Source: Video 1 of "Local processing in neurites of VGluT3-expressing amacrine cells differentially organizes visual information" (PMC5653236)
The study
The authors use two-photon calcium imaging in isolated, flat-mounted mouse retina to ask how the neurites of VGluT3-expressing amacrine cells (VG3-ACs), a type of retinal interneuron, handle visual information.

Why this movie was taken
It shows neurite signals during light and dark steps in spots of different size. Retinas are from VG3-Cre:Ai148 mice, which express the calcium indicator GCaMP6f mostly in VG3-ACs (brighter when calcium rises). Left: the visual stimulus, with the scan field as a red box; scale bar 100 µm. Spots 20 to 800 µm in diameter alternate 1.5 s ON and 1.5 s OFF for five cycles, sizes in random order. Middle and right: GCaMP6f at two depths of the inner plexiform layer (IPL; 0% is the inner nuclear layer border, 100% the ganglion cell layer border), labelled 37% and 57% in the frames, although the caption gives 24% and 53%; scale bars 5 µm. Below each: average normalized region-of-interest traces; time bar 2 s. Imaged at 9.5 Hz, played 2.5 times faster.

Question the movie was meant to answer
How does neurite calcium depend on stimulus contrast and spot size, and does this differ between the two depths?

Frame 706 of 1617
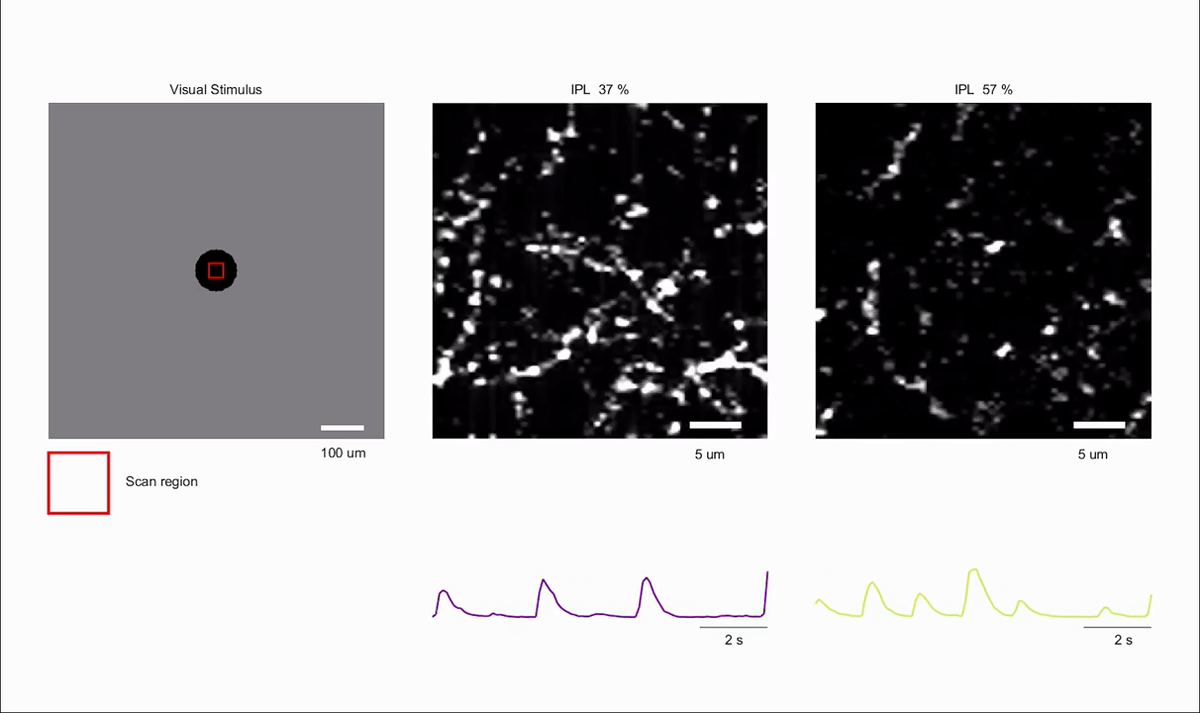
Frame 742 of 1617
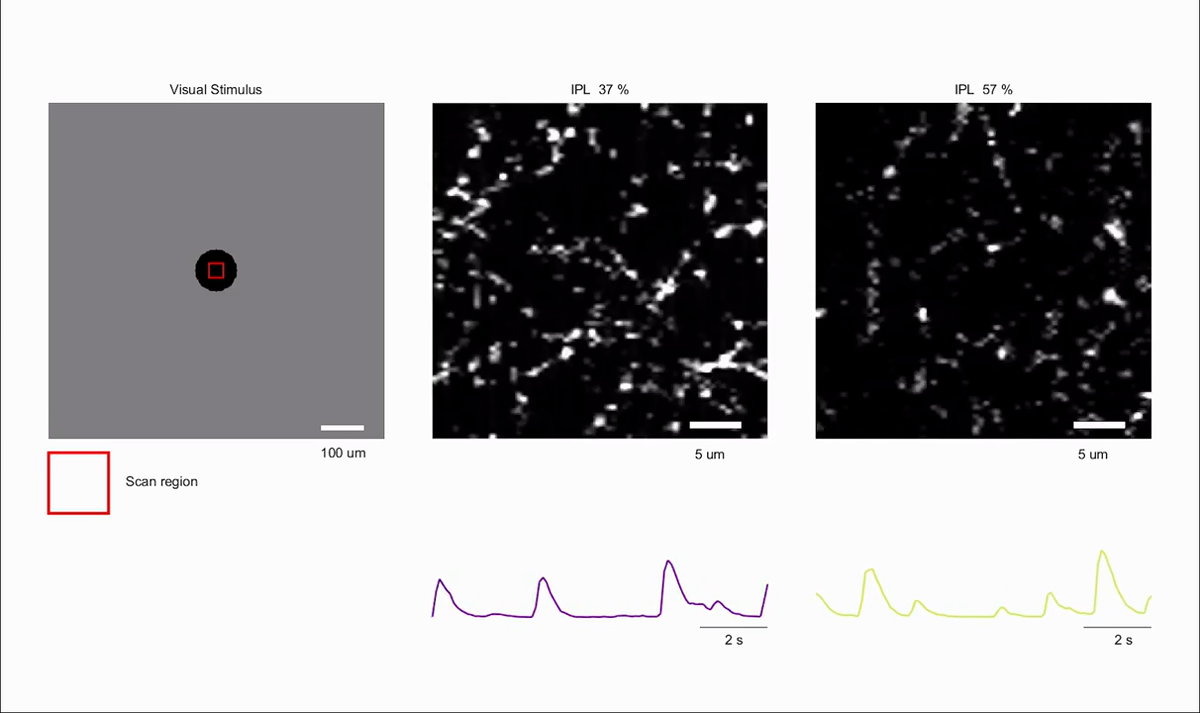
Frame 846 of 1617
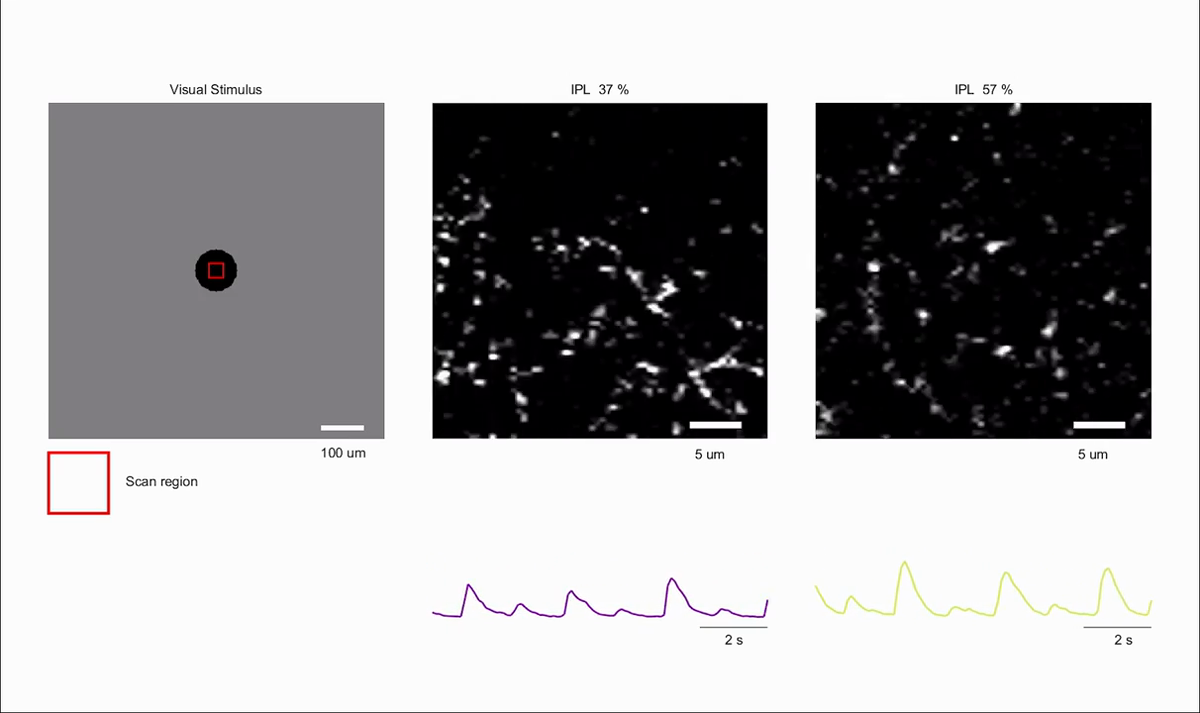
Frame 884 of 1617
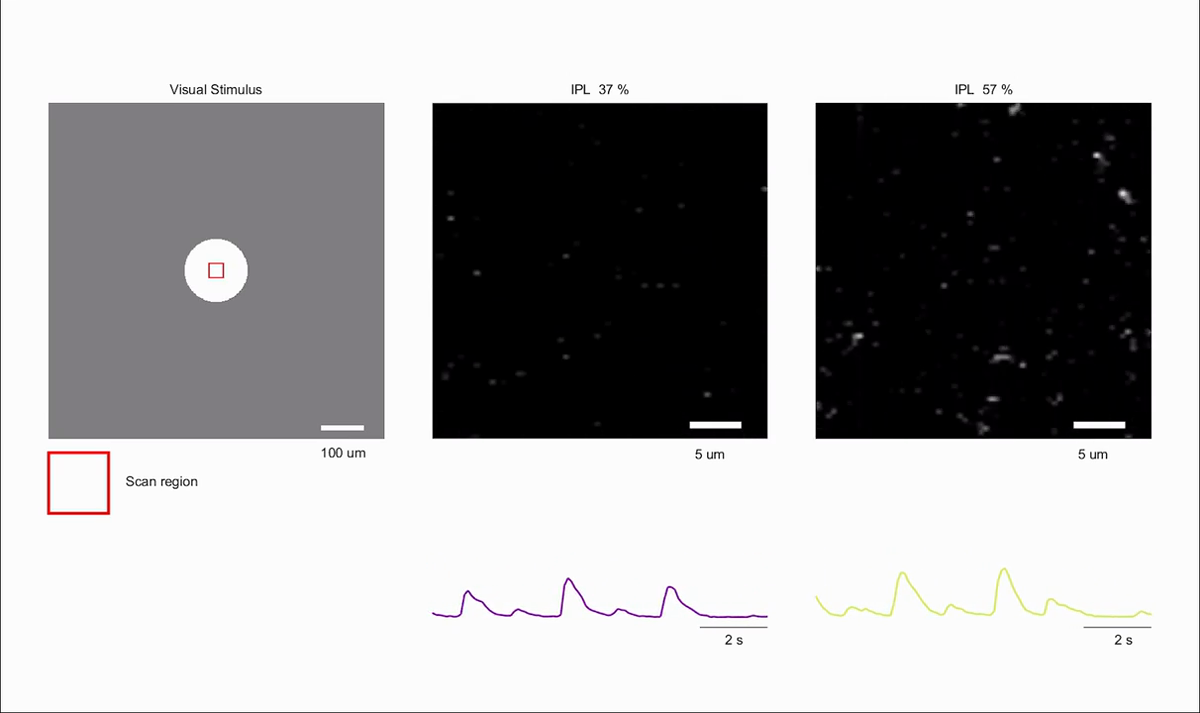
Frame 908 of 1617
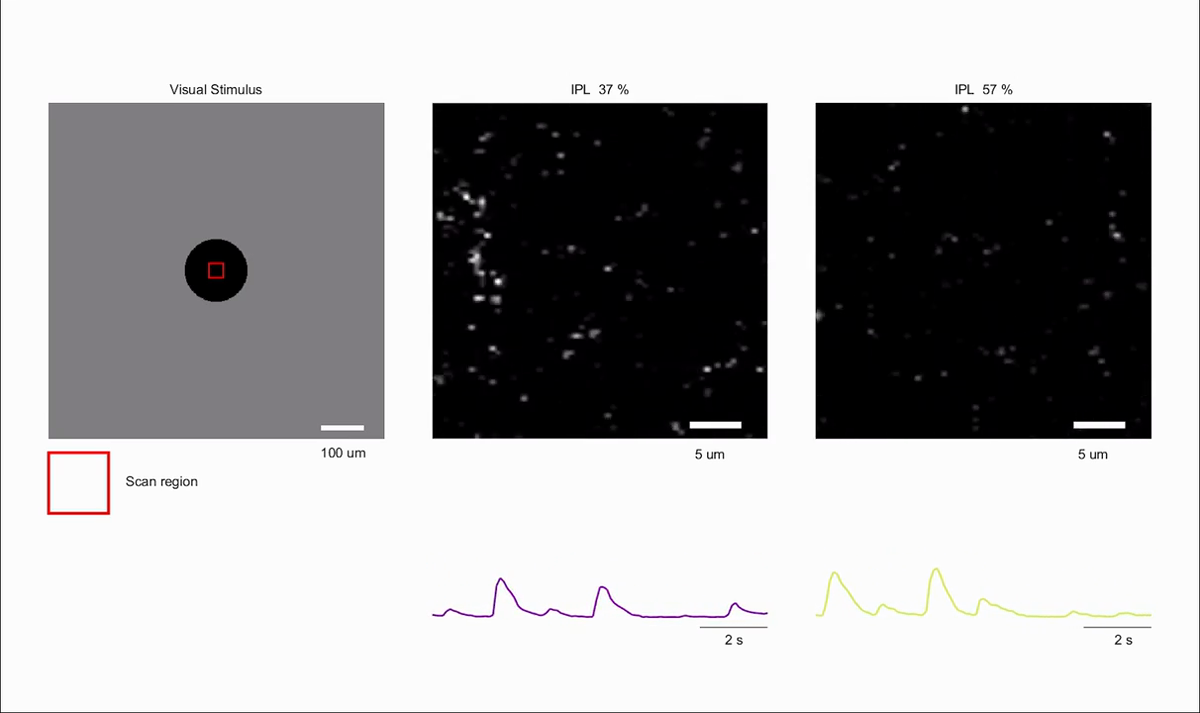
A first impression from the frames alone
Neurites at two depths take turns with opposite contrast preference, yet keep a minor response to the other sign. Seen: with one spot size, dark steps drive tall 37% transients (706, 742, 782, 846) and small 57% bumps, while white steps light up 57% widely (731, 834) and leave 37% almost quiet. Known: OFF bipolar cells generally end in outer IPL and ON types deeper, and somatic VG3-AC recordings show ON-OFF responses. Inference: a neuron type that pools ON and OFF at the soma carries largely separate signals in its neurites, so bipolar input may be processed locally and transmitter release may differ by depth. The two fields may belong to different cells.

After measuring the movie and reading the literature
Retinal neurites' light–dark preference depends on depth
In one type of retinal interneuron, branches in an outer layer respond mainly when a small spot goes dark and branches in a deeper layer respond mainly when it goes bright, with a weaker response to the opposite change; this is real, and it is the main result of the source paper.

What this movie cannot show comes first: whether the two fields belong to the same cells, which bipolar cells drive them, and whether release differs with depth. It shows one field per depth.

Within that limit the observation holds. With the 100 µm spot, dark steps gave the larger response at the 37% panel in 5 of 5 cycles, and white steps at the 57% panel in 4 of 5; the exception is the first white step, from grey. Polarity was -0.66 and +0.55. Among bright sites chosen on separate cycles, 5% preferred ON at 37% and 96% at 57%.

The weak response to the opposite step is a true rise in 4 of 4 and 5 of 5 cycles, and is about ten times stronger on the preferred sites than elsewhere. My first overlap figure, 0.84, was inflated by residual decay; the corrected values are 0.60 and 0.76. Maps of the two depths do not match, which speaks weakly against leak between planes.

Two results narrow the reader's wording. At 37% the opposite response almost vanishes with the 50 µm spot. At 57% the same spot evokes more OFF than ON (-0.16), turning to ON from 75 µm upward. The layers are biased, not separate channels. Figure 2A shows this, and the paper attributes it to larger ON receptive field centres. Video 2, at 53%, repeats the deep preference in 15 of 15 bars over or near the field; Video 3 cannot test it.

The finding is the headline of the source paper, whose text cites this movie for it. Figure 1 plots the traces, the polarity of 5814 sites from 11 mice, and their match to bipolar stratification. It also contains the test the reader asked for: polarity shifts within the arbor in both dye-filled cells, one of them at p < 0.05 only. Nerve crush, which removed 74% of labelled ganglion cells, left the shift. A 2024 study joining calcium imaging to electron microscopy fitted the published polarities with a length constant near 19 µm and made inhibitory shunting plausible.

Caption depths (24/53%) disagree with the panel labels (37/57%), but either pair straddles the crossover in Figure 1D. The observation is real, local processing is supported by the paper rather than by this movie alone, depth-dependent release is untested, and nothing in the claim is new.

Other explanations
1. Different VG3 cells, or another labelled type, at each depth (about 4%). Cannot be excluded from this movie. Against, from the paper: the shift within 2 of 2 filled cells; it survives optic nerve crush, which cut GCaMP6f-positive ganglion-cell-layer somata by 74%, not 100%; 111 of 111 GCaMP6f-positive cells were VGluT3-positive.

2. The minor response is light from the other layer (about 4% as main cause). Against: it lies on the same sites as the major response, and maps of the two depths do not resemble each other (r no more than 0.10). The cross-depth test is weak because lateral registration of the two fields is unknown. For: the minor ON at 37% is small and less reliable (split-half 0.54).

3. The minor response is the tail of the previous response. Partly true of my first maps. Rejected for the response itself at 100 µm: rises from a local minimum in 4/4 and 5/5 cycles. Not rejected for 37% at 50 µm, where there is little response to test.

4. Display or sorting artefact (below 2%). Sizes are shown in order though presented randomly, and caption depths (24/53%) disagree with panel labels (37/57%). Fig 2A shows the same pattern from many ROIs, and by Fig 1D either pair of depths lies on opposite sides of zero.

5. Fixed opposite channels at every size: rejected by the 50 µm data and by Fig 2.

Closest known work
PMC5653236 (source, opened): the same finding and interpretation, with larger n, single-cell and nerve-crush tests. Nothing of the first reader's claim is left as new.

PMC10997783 (Friedrichsen 2024, passages opened): same cell and indicator, polarity by depth plus EM of the same tissue; outer dendrites OFF, inner ones more mixed. It adds wiring, a length constant and a shunting model. Its more neutral inner dendrites, from 50 x 60 µm bars, are in keeping with the size dependence seen here. It cites Chen, Lee and Zhou 2017 (PNAS), whose title reports ON-OFF asymmetric, layer-specific processing in these dendrites; I could not find that paper, so I saw only its citation.

PMC4467229 (Kim 2015, passages opened): transient ON and OFF excitation converges on these cells in patch recordings; no neurite imaging by depth in the passages read.

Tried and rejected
My first ON-OFF map correlation (0.84 at both depths) was inflated by residual decay and is withdrawn; strict-rise values are 0.60 and 0.76.
First Video 2 measurement returned nothing because of a wrong crop and threshold; redone in a check.
Separate ON-only and OFF-only neurites in one field: not supported, since the minor response is concentrated on the preferred sites, though label brightness could add to that overlap.
Leak between planes: no support, weak test.
Saturation: no more than 3% of pixels at 100 µm.
Cycle 1 excluded from polarity because it starts from grey; including it leaves the sign unchanged (calculated).
Not possible here: tracing both fields to one cell, measuring release.

